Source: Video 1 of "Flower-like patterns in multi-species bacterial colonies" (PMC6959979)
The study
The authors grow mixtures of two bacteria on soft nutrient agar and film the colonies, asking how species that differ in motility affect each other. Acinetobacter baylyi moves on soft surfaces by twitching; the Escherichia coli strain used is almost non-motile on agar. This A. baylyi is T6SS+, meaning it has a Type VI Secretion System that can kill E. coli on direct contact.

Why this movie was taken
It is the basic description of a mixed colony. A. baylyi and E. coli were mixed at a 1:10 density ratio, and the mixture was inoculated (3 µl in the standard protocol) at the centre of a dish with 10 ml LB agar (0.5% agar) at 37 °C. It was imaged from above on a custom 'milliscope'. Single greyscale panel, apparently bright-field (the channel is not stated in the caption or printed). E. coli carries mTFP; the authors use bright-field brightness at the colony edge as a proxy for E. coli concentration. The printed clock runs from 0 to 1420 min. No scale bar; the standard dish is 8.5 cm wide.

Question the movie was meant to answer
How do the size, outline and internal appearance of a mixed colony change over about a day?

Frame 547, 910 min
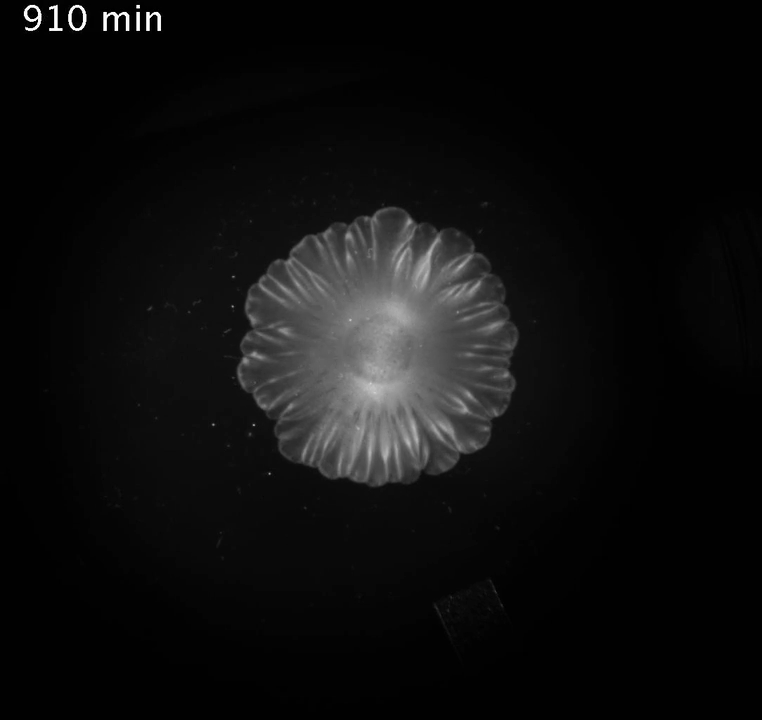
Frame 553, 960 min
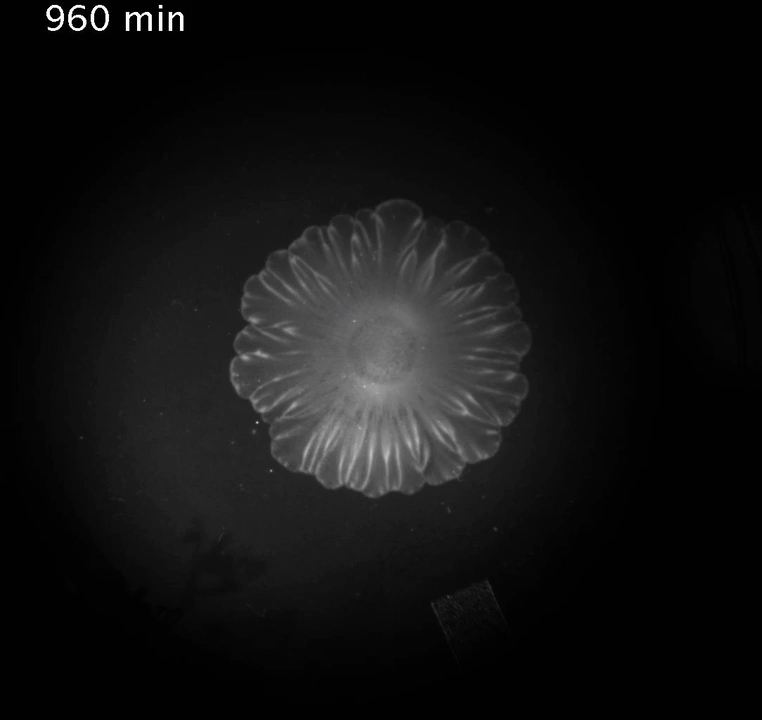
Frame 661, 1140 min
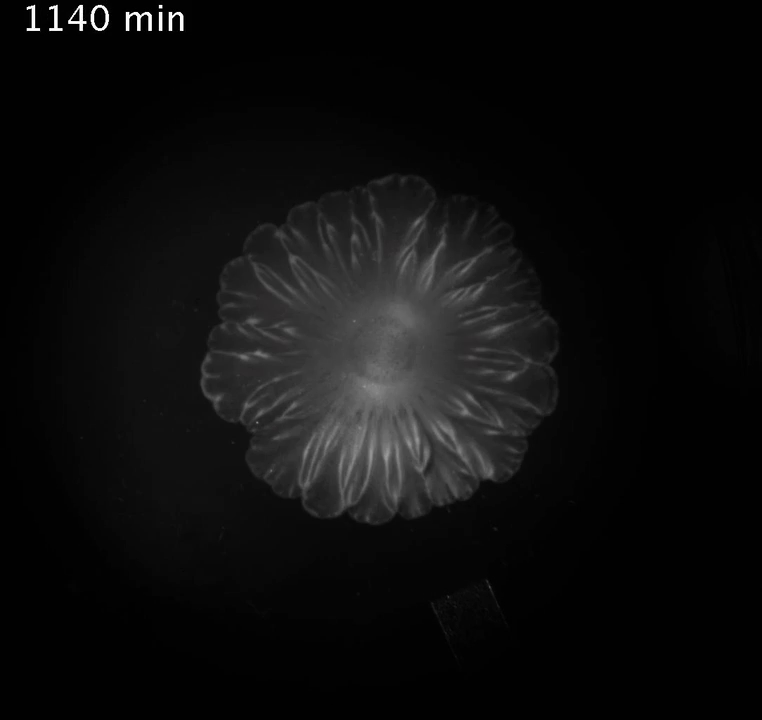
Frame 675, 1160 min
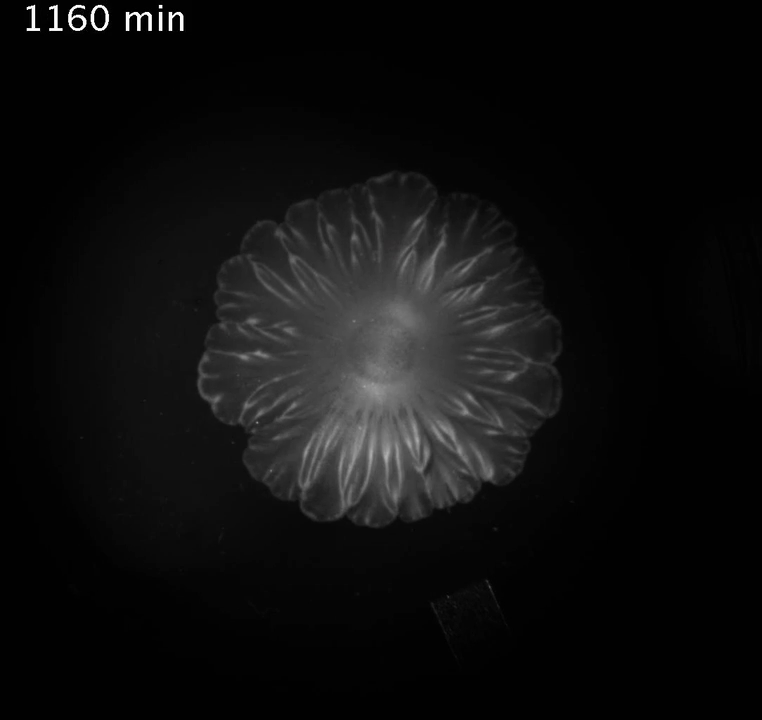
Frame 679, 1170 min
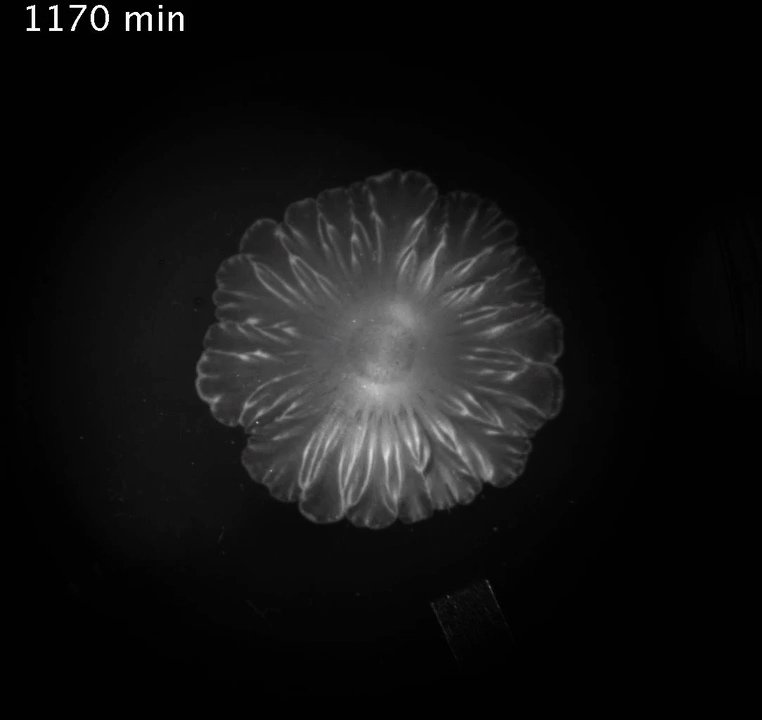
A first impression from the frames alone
The deepest, nearly stalled cleft sits on pre-existing surface specks, so a physical obstacle may have seeded it. Seen: two close specks lie on the bare agar to the lower left from the start. The margin reaches them around 900-960 min, the deep cleft then stays at that site, and a speck is still visible at its base at 1210-1300 min while the flanking petals pass and close beyond it. The notes explain this cleft by E. coli drag or folding and do not link it to the specks. Also seen: the round front passed a similar pair of specks at the upper left of the early colony at about 310-350 min with no lasting dent, and another lower-left speck was later overrun without a comparable cleft. Inference: a small obstacle or agar defect may pin the late front, when it is petalled and perhaps slowed by E. coli, but not the early smooth front. The margin's response to a perturbation would then change with colony state. It also warns against using this cleft as evidence of E. coli stalling. One coincidence in one colony could be chance, since specks are numerous and clefts are many.

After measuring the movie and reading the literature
Deep colony cleft predates the specks it reaches
The deepest notch in the edge of one mixed bacterial colony runs over two bright specks that were there from the start, but it was already the deepest notch more than four hours before reaching them, so touching them did not start it; whether they held it up for about an hour afterwards is undecided.

A mixed colony of twitching A. baylyi and near-immotile E. coli spreads as a smooth disc, then breaks into petals separated by clefts. The first reader saw that the deepest cleft, at lower left, sits on two specks present from the first frame, and suggested they seeded it. This is one cleft in one colony; the tests that would settle cause (placed beads, replicate colonies, E. coli fluorescence over time) cannot be run here.

The coincidence is real. The cleft keeps the specks' bearing throughout, and the front reaches them between about 970 and 1060 min. They belong to the dish: when it was turned, they moved as fixed colony marks did. Whether they are on the agar or beneath it cannot be told.

The order of events rules out seeding by contact. By 700 min, at least 270 min early, this was the deepest notch at 95-360°, and it stayed the deepest of 100-265° in every sampled frame to 1300 min. The authors' own outline in Video 7, same colony, shows it before contact too.

The cleft did not stay put. Its tip advanced from radius 142 to 203.5 px between 980 and 1400 min, and its depth against the flanks stayed on the line set before contact: 22.4 px at 1140 min, 21.1 predicted.

A brief hold-up remains possible, and several measurements favour it. While passing the second speck the cleft ran at 0.56 of the median speed, one of the two slowest readings among about 7 notches. Its residual deepened from -8.1 to -19.3 px between 900 and 1140 min. Among 11 bright specks tested singly, these two had the most extreme drops, both at the 2nd percentile, and the second deepest notch never fell below 0.82. But these are a single event, an equally slow hour occurred at 102°, and a fainter speck in the second deepest notch changed it by only -0.5 px. Specks do not dent the front on average: 86 specks, mean change +1.24 px. Slow cusps also arise in the paper's obstacle-free model.

I conclude, at about 0.70, that this is an ordinary cusp of the published front instability that met the specks by chance; at 0.27, that they also held it up briefly; at 0.03, that they seeded it. Why this sector lagged first is unknown. E. coli drag is the paper's explanation, but my brightness measure failed its own check. Obstacle dents and pinning are known in other fronts; there the dent follows the obstacle.

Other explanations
1. Contact with the specks seeded the cleft. About 0.03. Against: deepest notch at least 270 min earlier, which meets the first reader's own refutation condition. A fainter speck on the ray (radius 95 px, amplitude 16) is no better: a deficit of about 1 px is there by 500-540 min with the front at 75-82 px, though that is near the measurement limit.
2. The specks briefly held back an existing cleft. About 0.27. For: slow hour at 0.56 of median just as the second speck is passed; 2nd-percentile drops at both. Against: depth against its flanks stays on the earlier line; an equal slow hour at 102-103°, not checked for specks; speck D (131°), similar in brightness to the first, was passed with its sector still ahead, although its lead fell by 4.0 px (21st percentile); speck H, inside the second deepest notch, changed it by only -0.5 px (39th percentile), although that notch's slowest hour (0.82) came at the same time.
3. E. coli drag (the paper's mechanism) as the cause of the lag. Compatible with the best explanation, but not shown for this cleft. The edge there was not brighter than elsewhere: 34th-66th percentile at 580-700 min, mostly at or below the 23rd from 820 to 1100 min. My proxy gave brightness-speed rho +0.15 at 570-690 min where the paper reports -0.67, so it decides nothing.
4. Artefact. Rejected for the early notch: by eye, two trackings, authors' outline. Possible contribution to the 910-960 min step.

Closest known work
Nearest opened: PMC6959979 (source): cusps from front instability, in this very colony; no obstacles discussed. What is left as new is only an unproven slow hour at two specks.
PMC4690605 (opened, passages): isolated obstacles dent a spreading phage T7 front; the kink forms behind the obstacle and heals. Same: obstacle and front shape. Differs: here the dent came first.
PMC6513619 (opened, passages): E. coli colonies on rough agar, local front pinning. Same: surface heterogeneity slows parts of a front. Differs: one species, imposed roughness.
PMC8526172 (search result only): modelled effect of scattered obstacles.

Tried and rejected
- Background-fit segmentation failed after the 960 min brightness change; replaced by front tracking per direction.
- Specks in-painted before re-tracking so their glare could not mimic colony edge.
- Exponential fit overpredicts later depth; the line was chosen because it fits, so the 'no jump' result depends on that choice.
- Edge brightness as E. coli proxy: wrong sign against speed, not used.
- Dish movement as a test of speck depth: specks fit the dish transform, depth unresolved.
- The 12-speck deficit before arrival (p=0.047) includes both cleft specks and is not used as evidence.
- Video 7 shape matching unreliable for near-circular frames (correlation 0.49 at frame 60); late frames only.
- 116 notch measurements are overlapping windows, about 7 distinct notches; a rerun with a slightly different exclusion gave 119.

